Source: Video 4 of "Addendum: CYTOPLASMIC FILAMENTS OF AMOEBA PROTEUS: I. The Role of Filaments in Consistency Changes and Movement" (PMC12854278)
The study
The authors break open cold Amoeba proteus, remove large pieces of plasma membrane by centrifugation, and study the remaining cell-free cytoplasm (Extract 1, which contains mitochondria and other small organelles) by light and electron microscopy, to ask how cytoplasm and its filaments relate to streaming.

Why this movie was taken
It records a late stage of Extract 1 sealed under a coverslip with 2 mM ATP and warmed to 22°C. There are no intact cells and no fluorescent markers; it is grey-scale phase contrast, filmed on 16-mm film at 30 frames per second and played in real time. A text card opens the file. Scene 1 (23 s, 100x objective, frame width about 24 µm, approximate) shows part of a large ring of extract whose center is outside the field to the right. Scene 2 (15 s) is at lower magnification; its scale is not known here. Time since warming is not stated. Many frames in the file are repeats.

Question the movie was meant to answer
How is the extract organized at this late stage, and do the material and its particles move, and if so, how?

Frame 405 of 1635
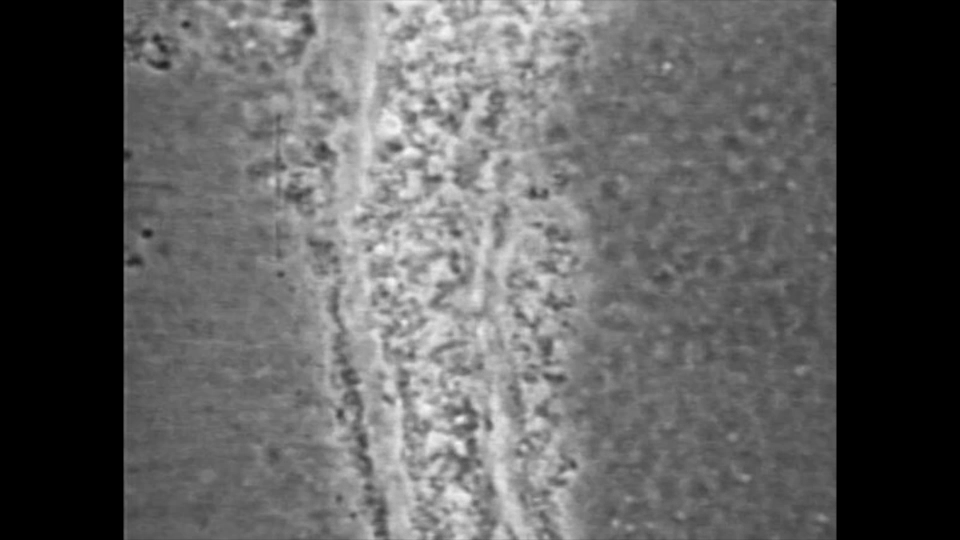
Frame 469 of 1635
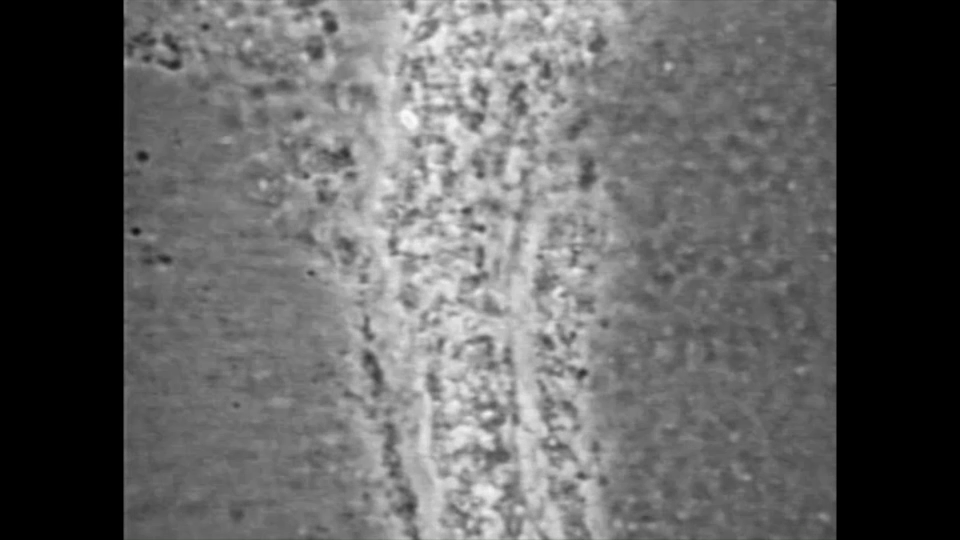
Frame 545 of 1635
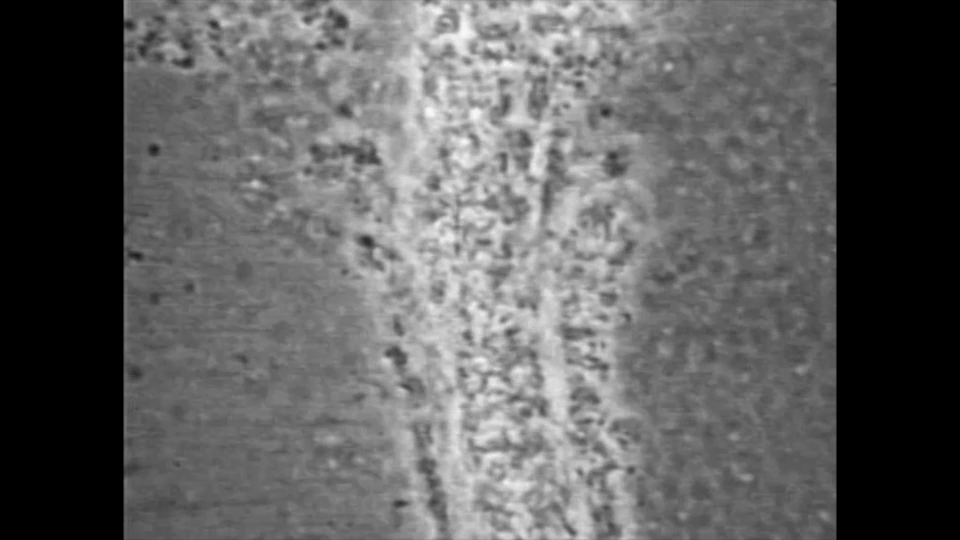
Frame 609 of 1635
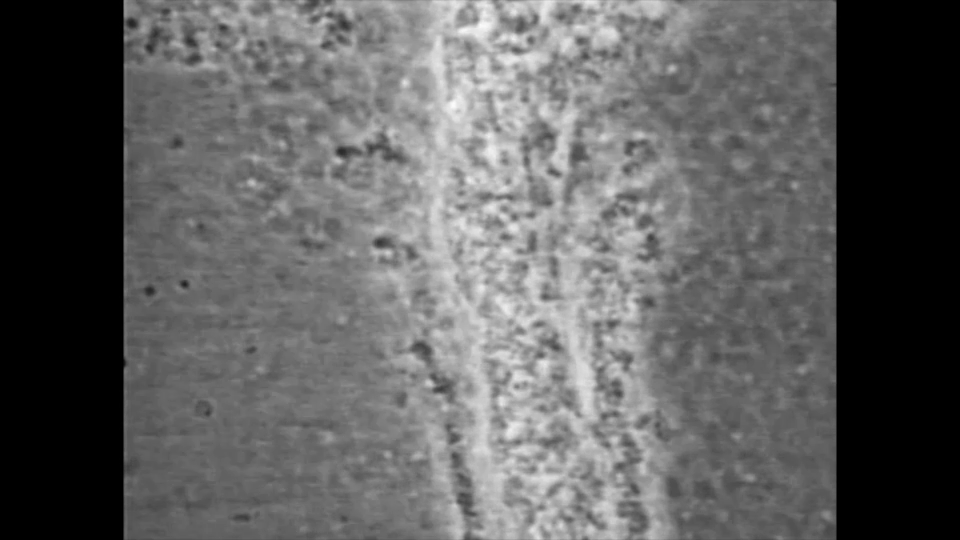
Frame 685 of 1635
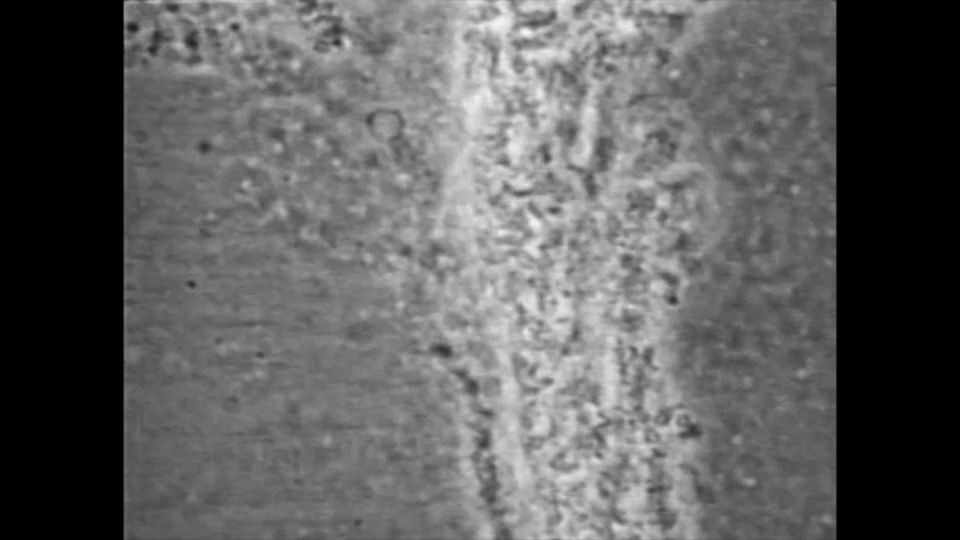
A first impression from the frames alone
Neighbouring particles run in opposite directions, and some reverse, along parallel lines behind the ring. Dark particles about 1 µm apart separate by moving inward and outward at once, and individual ones reverse along nearly the same line. For example, one of a close pair shifts outward between 609 and 653 while its partner hardly moves. Towing by the ring or a single fluid flow cannot produce this. Motors on trailing fibrils of mixed polarity, a particle exchanging tracks, or elastic recoil of separate fibrils could. Living amoeba streaming is usually described as bulk flow, so individual bidirectional transport in a cell-free extract is notable.

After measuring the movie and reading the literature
Particles pass both ways behind the ring
In one film of broken-open amoeba cytoplasm, a few small particles about a micrometre apart glide in opposite directions, and some turn back, behind a shrinking ring of gel, so neither the ring's pull nor one shared flow can explain all of the movement.

Behind the contracting ring of Amoeba proteus extract lies a nearly empty zone crossed by faint lines. A few particles there move along the same radial axis, and the first reader was right that they do not all go the same way.

After removing film-gate jumps, which are vertical and shared by the whole picture, x-t plots show crossing lines and sharp turns. From frames 391 to 436 one particle moves outward at 0.81 µm/s while another, about 0.9 µm to its side, comes in at about 0.6; the second then turns and leaves at 0.45 on nearly the same line. In the reader's pair one moves 0.81 µm out and the other only 0.11 µm. Late in the scene a small particle travels 3.9 µm outward at 1.6 µm/s while a larger one 1.2 µm away comes in at 0.6.

This is a minority behaviour: 12 of 77 automatic runs, in 10 of 47 tracks, are outward, and there are 4 distinct antiparallel pairs. Shuffled frames give none. Cold extract shows isotropic jitter with 2 chance-like pairs, and in the earlier warm stage neighbours nearly always move together. It is seen in one scene, with no replicate.

What is not shown is that these runs follow the visible fibrils. Run paths are no darker than parallel lines beside them, 34 of 66, and the angle test also failed. Only three hand-picked runs of nine lie on an unusually dark line.

A recoil test separates the cases. Texture on the particle's own line stayed almost still during 4 of 6 measurable runs, including the long outward one, whereas the same measure finds the moving ring. In the other two, an outward and a fast inward run, the material moved with the particle. Recoil or carriage therefore explains some runs but not the clearest outward ones. Towing cannot give outward runs. Brownian motion does not fit the long runs. Flow at different depths is unlikely but not excluded, as there are no beads and depth is unknown.

I infer active transport of individual particles, perhaps by myosin on thin actin fibrils; no motor was tested. The addendum already points to particles moving on the trailing fibrils, without directions or speeds; its two figures are portraits and a film reel. The 1970 paper could not be opened. Two-way traffic on actin bundles is known in plant cells, and Acanthamoeba myosin-I moves vesicles on actin. The finding is a modest, measurable addition of a known kind. Beads and separate myosin and microtubule inhibitors would decide the mechanism.

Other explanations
1. Recoil or contraction of separate fibrils carrying particles: about 15% as the main cause, and likely for some runs. For: P4 and, largely, P9 move with their texture (2 of 6); P1 snaps back abruptly. Against: 4 of 6 leave texture behind; P6 keeps speed for 3.9 µm.
2. Eddies or counter-flow at different depths: about 10%. For: depth unknown; run paths not tied to visible streaks overall (34 of 66). Against: neighbours turn at different times; knots and a white body near P6 stay while P6 and P5 pass in opposite directions. No beads, so not excluded.
3. Towing by the ring: fits many inward tracks; cannot give outward runs. P9's 0.99 µm/s exceeds the ring's speed, but its surroundings moved too, so it is not evidence of a motor.
4. Brownian motion between fibrils: unlikely for long runs (exponents 1.25-1.89); fits P8 (0.56) and possibly small wobbles.
5. Film jitter or tracking error: under 1% for the hand-checked cases; automatic linking may contain mistakes.

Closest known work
Nearest: PMC12854278 (opened): same film, reports particles moving on trailing fibrils. Left as new: opposite directions in neighbours, reversals and speeds, in one scene.
PMC3953408 (opened, passages): mitochondria turn round and move both ways along actin bundles in Arabidopsis root hairs; same kind of traffic, in a living plant cell.
PMC10693453 (opened, passages): Acanthamoeba myosin-I moves membrane vesicles along actin filaments; a candidate motor in another amoeba, not tested here.
PMC5155589 (opened, passages): particle motion in living Acanthamoeba is superdiffusive, largely driven by myosin II; it also cites colchicine-sensitive motion of mitochondria and small particles, so microtubules cannot be dismissed.
From memory, not opened: Allen and colleagues 1960 on dissociated amoeba cytoplasm (cited in the addendum) and classic saltatory-motion work; these may already describe two-way motion.

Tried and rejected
My first draft said particles run along stationary fibrils in general and outrun the ring; a check made me withdraw both. Streak-coincidence test: chance for automatic runs (34 of 66) and hand-picked runs (5 of 9). Angle test: chance. Velocity correlation of neighbours under 0.75 µm is weakly positive (0.20), as slight shared motion would give. A low-threshold tracker was discarded. Long-lag streak textures were scattered (lags -29 to +25 px for the upper streak). A control run gave no output, repeated with fewer frames; Video 3 was sampled every 4 frames, Video 4 every 3. P6 before frame 850 is too faint to use.

